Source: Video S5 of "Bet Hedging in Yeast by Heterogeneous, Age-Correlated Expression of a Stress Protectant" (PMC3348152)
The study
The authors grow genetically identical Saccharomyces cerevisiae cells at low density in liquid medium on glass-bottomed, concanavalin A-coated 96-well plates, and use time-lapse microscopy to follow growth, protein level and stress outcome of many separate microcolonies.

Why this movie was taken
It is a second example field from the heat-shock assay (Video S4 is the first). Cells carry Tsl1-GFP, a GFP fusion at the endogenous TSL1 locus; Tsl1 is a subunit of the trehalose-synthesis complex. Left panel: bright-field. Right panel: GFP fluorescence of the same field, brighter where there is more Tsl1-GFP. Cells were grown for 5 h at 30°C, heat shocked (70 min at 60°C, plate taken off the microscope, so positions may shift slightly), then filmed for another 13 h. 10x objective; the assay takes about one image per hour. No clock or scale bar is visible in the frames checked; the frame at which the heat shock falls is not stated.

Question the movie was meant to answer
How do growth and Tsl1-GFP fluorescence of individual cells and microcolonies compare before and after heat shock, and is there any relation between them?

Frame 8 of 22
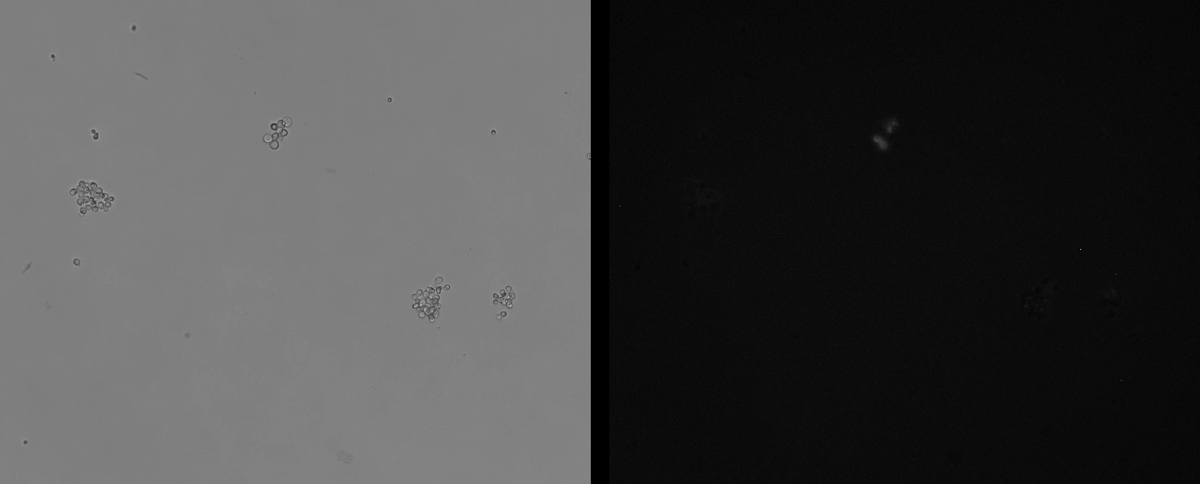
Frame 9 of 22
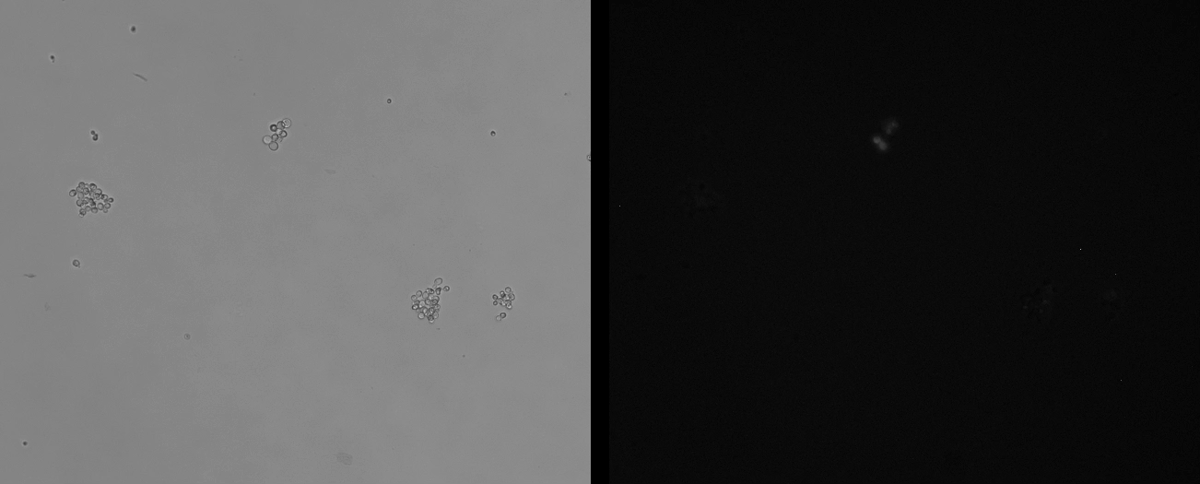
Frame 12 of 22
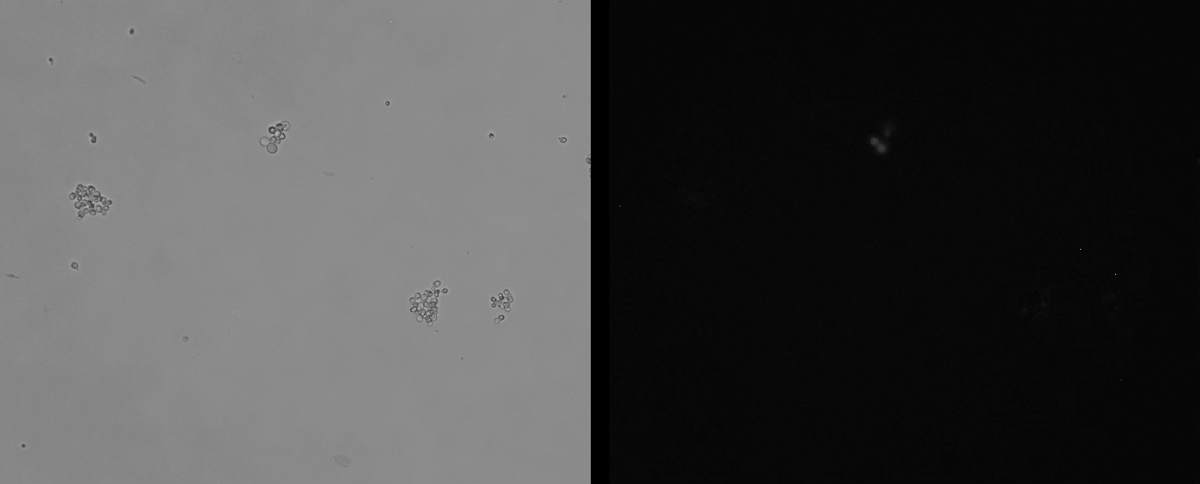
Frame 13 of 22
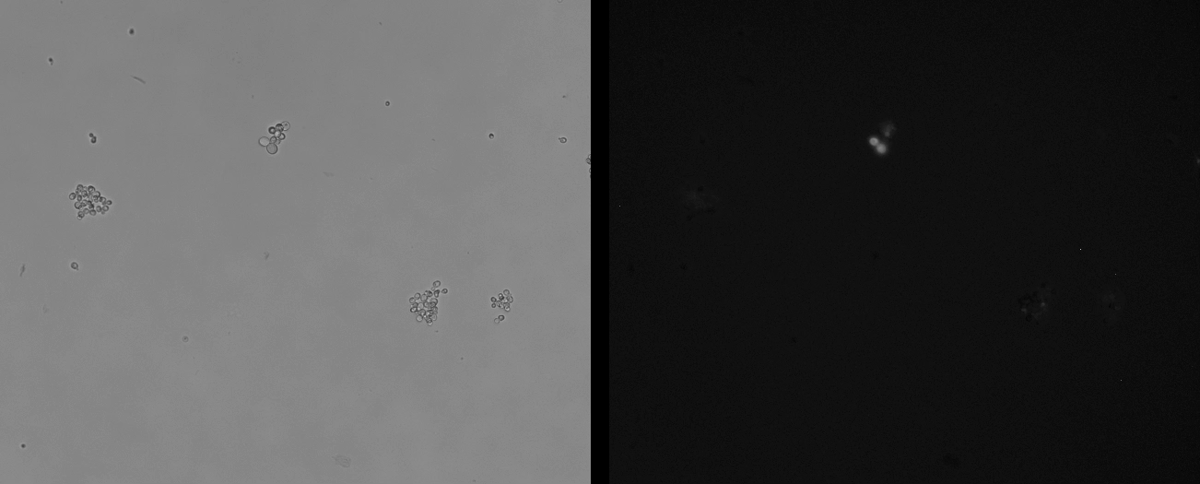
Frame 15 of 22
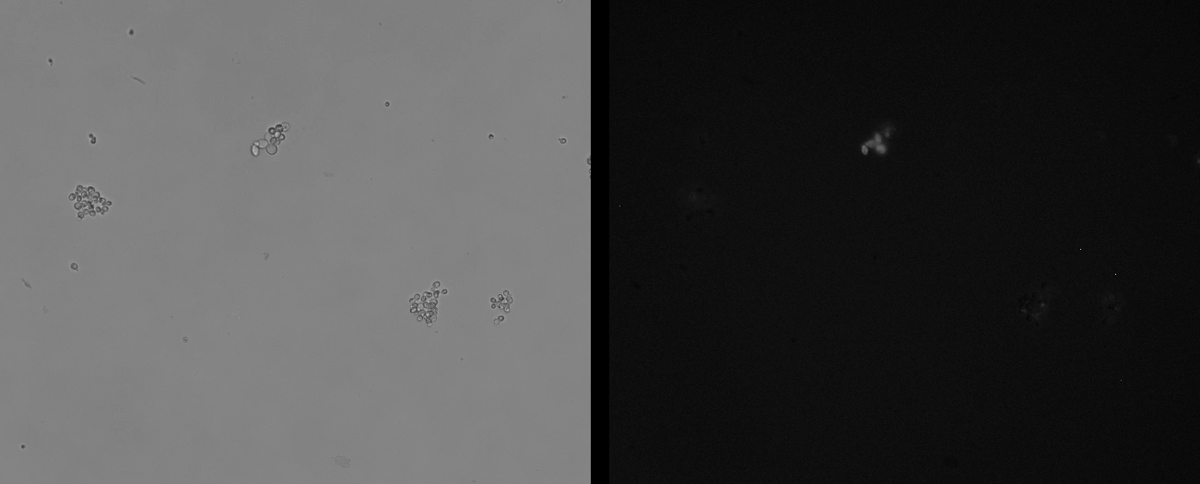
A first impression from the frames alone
Siblings with weaker but detectable Tsl1 do not recover, hinting at a threshold inside one clone. Frames: just after heating, two parts of the clone glow. Only the brighter end regrows. The other end, dimmer but still above the low-Tsl1 clones, includes a large pale cell of broadly similar size to the survivors, yet it never visibly buds and shrinks abruptly around frame 21; the small dark cells keep their arrangement. Inference: being in the slow clone and having some Tsl1 was not enough, so survival may depend steeply on the amount of a protective state. Clone membership, position and medium are shared, making this a better internal comparison than clone against clone. Cell size is only roughly matched and the numbers are tiny.

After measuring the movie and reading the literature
Dimmer sister yeast cells die; threshold unproven
In one slow-growing yeast family two cells from its brightest part regrew after heating while at least five dimmer-end sisters did not, but the one other family that could be checked lost its brightest small cell, so a survival cut-off in the amount of the protective protein is not shown.

What cannot be tested comes first: a threshold needs survival plotted against Tsl1 for many single cells, and these films offer two Tsl1-rich families, about twelve cells, at low magnification and without a death stain. The nearest available check, the companion film, went against the proposal.

The visible finding holds. After heating, two large cells at one end of a slow-growing, Tsl1-rich family swell and found the new colony. All five cells at the upper end stay in place without visible buds to the last frame, and the large pale one shrinks between frames 20 and 21. Two small low cells are later covered. None of the three dim clones regrows.

Tsl1 before heating is the useful quantity, because cells that fail lose fluorescence: a large sister falls from about 31 units to 6, and the pale cell fades from 12.5 to under 3. Cells were matched across the shock by their arrangement, with an error of 1.0 px against 2.4 px for the next solution. Before heating, four of the five upper cells were dimmer than the dimmer identified survivor, the pale one at about 0.6 of it. That agrees with the first reader. After heating, the two survivors rank first and second of eight. The brighter survivor was probably stacked on a dead cell, so its own earlier level is unknown.

The fifth upper cell, a small central one, is ambiguous. If its radius is 3 px, which fits best, it was denser in Tsl1 than that survivor in 84-91% of fits; at 4 px in only 28%; and its total light was lower in every version. This movie alone therefore neither shows nor excludes a threshold.

In Video S4, the one other testable family, the small cell brightest per area before heating becomes patchy, does not bud and fades, while less bright sisters give the outgrowth. It exceeded its large sister in 92-99% of fits, but the intervals are wide and its total light was probably smaller.

The source paper supplies the ordinary reading: survival of sorted cells rises from about 7% to 20% and 27% with Tsl1, in what the authors call a graded or probabilistic manner. Colonies with and without survivors overlap broadly in growth rate. A later model already assumes a cut-off in tolerance.

Seen: unequal fate among sisters, and that some Tsl1 is not enough. Untested: a steep dependence, its cause, and whether age or size decides. What is left as new is only a sister-by-sister look in two families.

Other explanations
1) Steep threshold in Tsl1 inside a clone (about 20%). For: A, B, C, E below H failed; survivors rank 1 and 2 of 8 after heating; D fits too if it is larger than 3 px or if total light counts. Against: S4's brightest small cell failed (1 of 1); D at its best-fitting size.
2) Cell age or size decides, Tsl1 only a marker (about 35%, overlaps the best explanation; untested). For: survivors are large; D and S4's failing cell are small; paper links Tsl1 to bud scars (Fig 5). Against: A and B were also large before heating and failed.
3) Post-heat dimness is partly the result of failure (about 70% as a contributor). For: A falls 31 to 6, E 21 to 0, B fades by frame 12. Against: A, B, C, E were already below H before heating.
4) Position or crowding (under 5%): cells touch and share medium.
5) Hidden late regrowth from the dim end (about 5%). Against: 5 of 5 upper cells stay visible to frame 22. X and G are covered.

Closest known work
Nearest: PMC3348152 (opened): survival rises gradedly with Tsl1 in sorted single cells and in whole colonies. Left as new: only a sibling-by-sibling look in 2 clones, too few to establish anything.
PMC3927587 (opened in passages): model in which every cell with tolerance below the shock severity dies, so the threshold idea is in print as an assumption; it describes resistance itself as graded.
PMC6241136 (opened in passages): cAMP/PKA/Msn2 control of Tsl1 heterogeneity; population survival, not sibling fate.
PMC7876269 (opened in passages): no influence of initial TSL1 level on microcolony growth; not a heat-fate test in the passages read.

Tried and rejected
My earlier statement that D exceeds H in 91% of fits is narrowed: it holds only for a 3 px radius. A model without D fits worse (rms 4.77 against 3.46), so a source there is needed. Post-heat GFP as predictor: rejected, since non-recovering cells lose signal. Ring tracking of the pale cell: failed. Aligning by distant clones: two estimates disagreed by a few px, replaced by matching the clone's own cells. Video S3: unequal Tsl1 among sisters, no heat. Five searches of titles and abstracts found no sibling-by-sibling Tsl1 and heat-fate study.

